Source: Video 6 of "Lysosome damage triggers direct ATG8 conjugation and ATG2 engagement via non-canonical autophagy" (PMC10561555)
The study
The authors damage lysosomes in cultured human cells with chemicals and ask how ATG8-family proteins, which can be attached to membranes by linkage to lipids, respond, and which autophagy-related pathway is responsible.

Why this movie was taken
It is one of several close-up live recordings made to follow the ATG8 protein LC3A over time, because its pattern is not well preserved in fixed samples. MCF10A cells (human breast epithelial line) expressing GFP-LC3A were treated with LLOMe (250 µM), a lysosome-damaging agent. Single panel, a small cropped region; GFP-LC3A is the only marker, shown in inverted greyscale (darker means more signal). Spinning-disc confocal image stacks were taken every 30 s; the printed clock (min:s) runs from 00:00 to 13:30. Whether 00:00 is the moment LLOMe was added is not stated. There is no scale bar in the frames shown. No lysosome marker is shown.

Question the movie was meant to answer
How does the GFP-LC3A signal in this region behave over time under LLOMe treatment, in amount, position, shape and movement?

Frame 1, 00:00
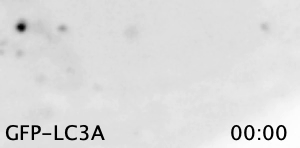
Most of the GFP-LC3A in this stretch of MCF10A cytoplasm is still diffuse, forming a pale, even haze that presumably represents the soluble, unlipidated pool; it thins toward one corner, probably where the cell gets thinner or ends. One compact, intense punctum stands out, with a few much weaker spots, several of them near it. These are probably small LC3A-bearing membranes such as basal autophagosomes, though aggregated reporter could look the same, and without a lysosome marker none can be called a lysosome.

From other work, ATG4 trims LC3A, and ATG7, ATG3 and the ATG12–ATG5-ATG16L1 complex then link it to a membrane lipid, turning a dispersed protein into a local membrane coat. This happens on forming double-membrane autophagosomes, but also directly on single-membrane compartments (CASM), when the V-ATPase recruits ATG16L1. LLOMe accumulates in lysosomes, where cathepsin C polymerises it into membrane-damaging products; the resulting leak and pH disturbance could trigger either route. The experiment asks where LC3A goes in response, and in what form.

No ring, tubule or widespread recruitment is visible yet. This is a low-recruitment starting state, but not necessarily an untreated one, since the time of LLOMe addition is unstated.

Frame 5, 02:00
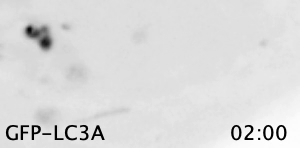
LC3A is now accumulating locally on membranes beside the original punctum. A pale body appeared next to it by 00:30, strengthened steadily, and by 02:00 nearly matches it, while weaker lobes fill the gap between them. Because the signal builds in place over about 90 s, this is probably new lipidation onto existing compartments rather than ready-made puncta arriving, although the bodies also draw closer together and clustering adds to the effect. The lobed, notched outline suggests several adjoining vesicles or an uneven coat. Another possibility is that LLOMe raises lysosomal pH and unquenches GFP already inside.

A second form appears separately: a faint, straight LC3A-positive thread, first seen at 01:30 and longer by 02:00. It is probably a membrane tubule extending, perhaps along a microtubule, but sliding into view is not excluded, and its parent organelle is unidentified.

Elsewhere, recruitment remains sparse and the soluble haze is not visibly depleted. Speed alone cannot separate CASM from autophagosome formation.

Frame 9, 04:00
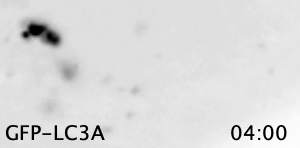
LC3A keeps loading onto the clustered compartments, and fastest where they adjoin: the weak lobes between the two strong bodies darken by 02:30 and by 03:00 form a dense mass that becomes the strongest part. The cluster bends, straightens and bends again while holding together, as tethered vesicles would; fusion cannot be judged, especially as the densest signal looks saturated. A separate hazy body nearby also strengthens gradually from 02:00, so recruitment is no longer confined to the cluster, though movement into focus could contribute.

The LC3A-positive thread is short-lived. At 02:30 it is longest, gently curved, and its near end almost reaches a broad, pale body, a possible parent, although a join is not resolved. By 03:00 it is about half as long, having shortened from both ends and left that body behind; by 03:30 two short rods lie in that region, followed by scattered small puncta at 04:00. This fits a tubule that detaches and breaks into vesicles, possibly membrane sorted away from a lysosome, but no scission is resolved, thread ends may leave focus, and the pieces could be unrelated arrivals.

The soluble haze looks undiminished, so the coats probably draw on a small fraction of the pool.

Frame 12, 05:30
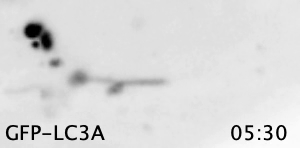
LC3A-positive membrane now extends as a tubule, this time apparently from an identifiable body. At 05:00 the hazy body has only a second, strengthening body beside it. By 05:30 a straight thread runs from the hazy body past its neighbour, several body-widths long. This strengthens the tubule interpretation of the earlier thread. Appearance within one 30 s interval suggests pulling by a motor along a microtubule, though LC3A coating a pre-existing tubule would look similar. The stronger distal stretch could reflect uneven coating or a second tubule arising from the neighbour, since contact and crossing cannot be told apart. A fainter thread also appears on the opposite side of the hazy body, apparently separate from it.

In the cluster, the largest body becomes rounder, while the small punctum detaches by 05:00 and then nestles between the two larger bodies, suggesting looser tethering than I implied. Another compact punctum appears at 05:30 between the cluster and the hazy body, so LC3A-positive vesicles are also arriving or being coated outside the cluster. The elongated partner dims and recovers, probably through focus or reorientation rather than LC3A loss and reloading.

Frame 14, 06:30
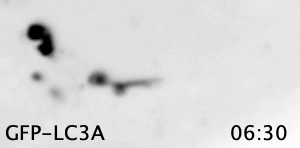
The LC3A-positive tubule now looks rooted in the smaller neighbour rather than the hazy body. By 06:00 the faint stretch linking the hazy body to it has nearly gone, while the stronger distal part persists and by 06:30 joins the neighbour, thickest at its base and tapering outward. This corrects my earlier reading of one tubule arising from the hazy body, although a shared thread that broke or lost its proximal part would look similar. The tip hardly advances, so this tubule is persisting rather than growing.

The hazy body moves toward the neighbour along the line of the former link, becomes denser and more compact, and by 06:30 abuts the tubule's base, so a renewed connection there cannot be excluded. Travel on a shared microtubule or a shortening tether could explain the movement; further lipidation or better focus could explain the density.

In the cluster, the small punctum is no longer separate, and the elongated partner becomes lobed. The punctum has probably docked there or left focus. An isolated spot now lies nearby from 06:00; the punctum seen between the cluster and the hazy body at 05:30 was closer to that place and is the likelier source, though 30 s sampling cannot decide. The thread on the opposite side disappears by 06:30.

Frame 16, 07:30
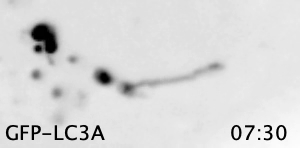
The smaller neighbour's LC3A-positive tubule resumes growth, so its earlier lack of advance was only a pause. By 07:00 it reaches nearly three times its 06:30 length, gently curved, then by 07:30 the tip has drawn back by about a sixth. A gap has reopened between its base and the hazy body, which supports the neighbour as its parent. Burst, then partial retreat, is what a motor pulling membrane along a microtubule against tension would produce. The tubule thins slightly and pales at 07:00, as if coated membrane were drawn out, but partly darkens again at 07:30. Its total LC3A signal more than doubles from 06:30, so coated membrane must flow in from the parent, or LC3A load along the tubule, during growth, unless more of it has come into focus. At 07:30 the tip is denser, perhaps from membrane gathering there before fission, but no release is visible.

The hazy body keeps concentrating LC3A into a compact, intense core without extending a tubule, so neighbouring compartments behave differently.

In the cluster, a small punctum reappears beside the elongated partner while the isolated spot persists; this fits docking or leaving focus, rather than conversion into that spot. Other weak puncta appear nearby, and a faint stub emerges from the partner, possibly another tubule.

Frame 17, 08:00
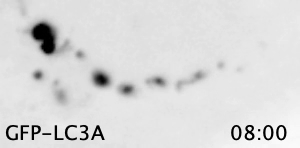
The smaller neighbour's LC3A-positive tubule breaks up along its whole length within 30 s. In its place, a line of separate pieces follows the former path: a dense short body near the parent, a longer rod still tubule-shaped, and a small punctum near the old tip. A very faint spot lies beyond that tip, so the tubule may have grown further before breaking, or a piece may have been carried outward. Together the pieces hold about nine-tenths of the signal the tubule had, so its LC3A-coated membrane has been divided rather than drawn back into the parent. Multiple fission is the likeliest reading, rather than the release at the tip I suggested at 07:30. The first piece is about twice as dense as the tubule was, as expected if stretched membrane recoils into a compact vesicle once tension is lost. Pearling, with necks too thin to detect, is not excluded. The parent persists as a compact body, so LC3A-positive membrane is probably being shed while the organelle remains.

This strengthens the fragmentation reading of the 04:00 puncta. In the cluster, the adjacent small punctum disappears again, and a faint thread now lies on the other side of the elongated partner, where the earlier stub is gone.

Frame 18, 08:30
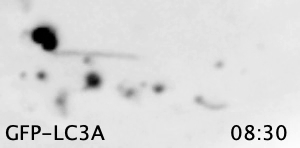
The large cluster now sends out its own LC3A-positive tubule. The faint short thread beside the elongated partner at 08:00 is replaced by a long, thin, nearly straight one reaching from the partner's edge past the hazy body. Tubulation is therefore not confined to the smaller neighbour. Extension this far within 30 s suggests motor pulling along a microtubule, although a pre-existing tubule swinging into line or focus is possible. Its paleness fits a narrow tube carrying little membrane, and need not mean sparse LC3A coating.

The pieces of the broken tubule no longer share a path: the dense piece has rounded up, the rod has moved aside and curved behind a denser end, and the small punctum has barely moved. Such independent behaviour favours true fission over pearling. The parent is now paler and irregular, so it may have lost coated membrane or shifted focus. The hazy body, now rounder, has backed away from it, arguing against a lasting tether between them.

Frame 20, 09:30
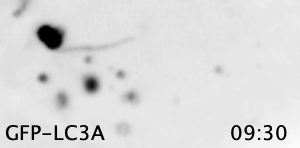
The cluster's LC3A-positive tubule is holding its length rather than extending or breaking. It stays joined at its base while its outer half swings to the other side and curves by 09:00, keeping roughly that shape at 09:30. A flexible membrane tube whose tip is still held, perhaps on a bending or different microtubule, would do this. Having survived 60 s, it contrasts with the tubule that fragmented by 08:00. A small punctum touches it at 09:00, then separates without visible fusion.

The released pieces are dispersing. The curved rod is gone by 09:00, and so is the dense piece from its former place. A stronger punctum now beside the parent is probably the faint spot that already lay there at 08:30, moving closer or into focus, although the dense piece returning is not excluded; transport out of focus or LC3A loss would explain the pieces that vanished. The small distal punctum barely moves and fades slightly. The parent persists.

The cluster rounds into a smoother oval, from tighter packing or fusion that saturation hides. At the region's edge another thread strengthens, so tubules probably form elsewhere too. A pale, round body, perhaps a lightly coated vesicle, appears at 09:30.

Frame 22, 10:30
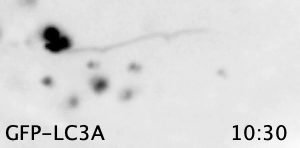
The cluster's LC3A-positive tubule was pausing, not finished: it resumes growth from the same partner, extending rapidly by 10:00 and more slowly by 10:30 to about double its 09:30 length. The stretch already present keeps nearly the same signal while the new length is added, so coated membrane, or LC3A loading, roughly keeps pace with extension; only the outermost part is fainter. Slowing would fit a motor working against rising membrane tension, though drift into focus could add apparent length. By 10:30 sharp bends and a small spur interrupt its curve, perhaps where it contacts microtubules or begins to branch. It remains unbroken two minutes after appearing.

The cluster separates into two rounded, touching bodies at 10:00 and becomes three-lobed at 10:30. This favours tight packing over complete fusion as the cause of the earlier smooth oval.

The hazy body now pales and broadens, so its LC3A signal is no longer rising; defocus or real loss could explain this. The pale round body is gone by 10:00, and the thread at the region's edge shortens to a blur, by retraction or by leaving view.

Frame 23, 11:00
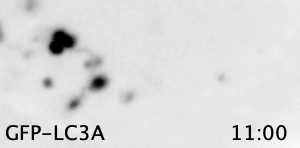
The cluster's long LC3A-positive tubule collapses within 30 s, ending at least two minutes of persistence. Only a faint, curved stub remains at its base, bending toward a pale body nearby. Unlike the tubule that broke by 08:00, it leaves no line of pieces along its path, so retraction is likelier than fission along its length: either the tip lost its hold and the membrane recoiled, or a motor drew it back, as dynein is reported to do for other tubules on LLOMe-damaged lysosomes (PMC11188082). The pale body is now more elongated and may include recoiled membrane, but an arriving vesicle or a severed tubule leaving focus is not excluded. The cluster stays three-lobed while its lobes rearrange, so its bodies remain packed rather than completely fused.

The hazy body becomes compact and intense again, so its paling at 10:30 was probably mostly defocus rather than LC3A loss. A faint new thread links it to a small punctum that has darkened and stretched along the same line. This is probably a short tubule or tether, but which body produced it cannot be told. Another pale body nearby has left its former position, by transport or loss of focus.

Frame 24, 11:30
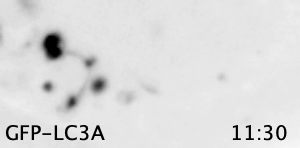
The cluster's LC3A-positive stub now looks like part of a longer, curved membrane connection. It reaches the pale body, which has become smaller and denser with a short spur, and a fainter thread continues from there to the stretched small punctum, with a weak tail beyond. This thread passes beside the hazy body without joining it, so my 11:00 link between hazy body and punctum was probably wrong. My reading of complete tubule collapse also weakens: the tubule may have partly recoiled and swung onto a new path, with the pale body as a swelling along it. Separate tubules meeting end to end, or vesicles lined up on one microtubule, would look similar, and the faint middle stretch leaves continuity unproven.

The cluster goes from three visible lobes to two, through rotation, stacking or fusion that saturation hides. The hazy body pales again, in keeping with its focus-related fluctuations. A faint, short curved thread appears beyond it, perhaps a tubule fragment or another tubule entering focus.

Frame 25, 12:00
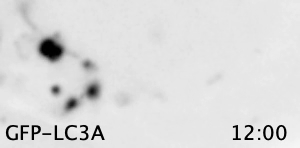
The curved LC3A-positive connection has lost its middle: the cluster still joins the pale body by a fading thread, but the stretch from there to the stretched punctum is no longer visible. The pale body also pales, and its spur now points toward the hazy body. One continuous tubule may have broken, but separate tubules or a shift in focus would look similar.

The hazy body moves toward the stretched punctum, and a short, faint thread again spans the gap between them. My 11:30 rejection of that link was therefore too firm, although the hazy body may simply have moved over a thread passing beside it.

A longer, curved thread now extends from near the cluster's opposite side to the region's edge, and a small nub appears on the cluster. The cluster may be tubulating in a second direction, or a tubule from outside may be reaching it; no join is resolved. The cluster itself becomes more compact but remains lobed. Far away, the faint spot becomes a short rod, perhaps a mobile tubule fragment.

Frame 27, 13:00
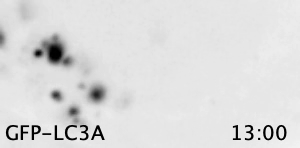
LC3A-positive compartments shift from a linked, tubular arrangement to mostly separate, rounded bodies. At 12:30 the pale body still has a faint thread to the cluster and another toward the hazy body, and the hazy body keeps its link to the stretched punctum. By 13:00 these threads are gone and the punctum has rounded up, as expected if tension was released by scission or retraction, although defocus could hide thin threads. A faint smear remains where the pale body lay, and a small weak punctum appears beside the hazy body; these may be remnants of the links, which would favour scission. The pale body has left its place while a similar small body touches the cluster, so it may have been reeled in along its thread; a newly budded vesicle would look the same.

The cluster loosens: a side lobe at 12:30 gives way to a compact, separate punctum by 13:00, leaving a smaller main body with weak lobes. Detachment of a packed vesicle or fission would both fit, and complete fusion becomes less likely.

Beyond the hazy body, the faint thread first seen at 11:30 and barely visible at 12:00 is longer at 12:30 and gone by 13:00, so a tubule there may have persisted and extended before leaving, if these are one structure. A dense body also enters at the region's edge.

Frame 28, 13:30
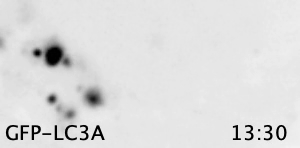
LC3A-positive membrane ends the recording mainly as compact bodies, with no distinct tubule, so the rounded arrangement of 13:00 has held. A very faint smear still curves from the cluster toward the hazy body, perhaps residual or out-of-focus membrane. The cluster packs together again: its two weak lobes disappear as the main body becomes larger, darker and smoothly oval. The lobes may have been drawn in, fused or rotated behind it, and saturation hides which. The punctum on one side stays separate and the small body on the other stays adjacent, so neither has been absorbed.

The three bodies outside the cluster shift by a similar small distance in the same direction, more than the cluster does. Shared cytoskeletal attachment or local cytoplasmic flow fits better than independent motor-driven runs. A faint spot appears between two of them, perhaps a small vesicle.

Over 13.5 minutes, LC3A built up on a few persistent bodies that repeatedly sent out tubules, which retracted, broke or left focus. The build-up was greatest near 07:30 and is now somewhat lower, while the soluble haze has slowly paled, through depletion, bleaching or both. LC3A-coated, tubulating damaged lysosomes would explain this, but lysosomal identity and CASM remain unproven here.

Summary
LC3A is normally a soluble protein, and linkage to lipid can turn it into a membrane coat. In this LLOMe-treated MCF10A cell, LC3A began mostly diffuse, with one strong punctum (00:00). By 02:00 to 04:00 it had built up on adjoining compartments, forming a dense cluster, and then on separate bodies nearby. This is probably new lipidation, although movement, focus and GFP unquenching could contribute.

These bodies then sent out thin LC3A-positive tubules, probably pulled along microtubules. One grew from a smaller body (05:30 to 07:30) and broke into a line of pieces by 08:00, which had dispersed by 09:00 to 09:30. The cluster's tubule appeared at 08:30, lengthened until 10:30 and largely disappeared by 11:00. Curved threads linked or aligned several bodies at 11:30, but these were gone by 13:00 apart from a faint smear. At 13:30 compact bodies remained, with no distinct tubules. The parent bodies mostly outlasted their tubules, so membrane was remodelled while the LC3A-rich compartments persisted.

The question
The movie answers this partly. LC3A clearly increases locally, from one strong punctum (00:00) to a cluster and several bodies (06:30). The signal on bodies and tubules peaks near 07:30 and is about a quarter lower by 13:30, while the cluster shrinks by about a third between 10:00 and 12:00; saturation, focus, bleaching and departing pieces prevent reading this as LC3A removal. The soluble haze holds to about 04:00, then pales slowly; depletion and bleaching cannot be separated, but the haze also falls in the study's wider-field LLOMe recordings. The cluster drifts by about its own width while its members rearrange, and smaller bodies move modestly. LC3A changes shape repeatedly: tubules extend (06:30, 07:30, 08:30, 10:30), fragment (08:00), disappear or retract (11:00), and give way to round bodies (13:00 to 13:30). Fission is well supported at 08:00 and 08:30, because the pieces keep about nine-tenths of the tubule's signal and then move apart; retraction is less certain. One region without an untreated control or lysosome marker cannot establish LLOMe dependence, lysosomal identity, or CASM over autophagosome formation.

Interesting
1. Tubules seem to end in different ways: one breaks into pieces (08:00), while another vanishes without a line of fragments (11:00). Fission machinery, tip attachment and opposing motors may compete; on LLOMe-damaged lysosomes elsewhere, JIP4 promotes tubule extension and RILPL1 with dynactin promotes retraction (PMC11188082). Confidence is moderate for the first and low for the second. Faster volumetric imaging with microtubule and dynamin-2 markers, plus kinesin, dynein or dynamin inhibition, would test this.

2. LC3A-rich bodies differ in behaviour: the smaller body tubulates while the hazy body beside it concentrates LC3A without a clear tubule of its own (07:30). Damage, membrane supply or motor recruitment may differ between them. Confidence is moderate. Galectin-3, LAMP1 and pH reporters could be compared with tubulation in many organelles.

3. LC3A supply seems nearly to keep pace with tubule growth. The smaller body's tubule pales during its burst (07:00) but partly recovers by 07:30, with total signal more than doubled since 06:30; the cluster's tubule doubles in length with little paling of its earlier stretch (09:30 to 10:30). Coated membrane flowing from the parent or local loading could do this. Confidence is low to moderate, because focus also changes tubule brightness. Bleaching a tubule and comparing GFP-LC3A with an independent membrane marker would distinguish inflow from local loading.

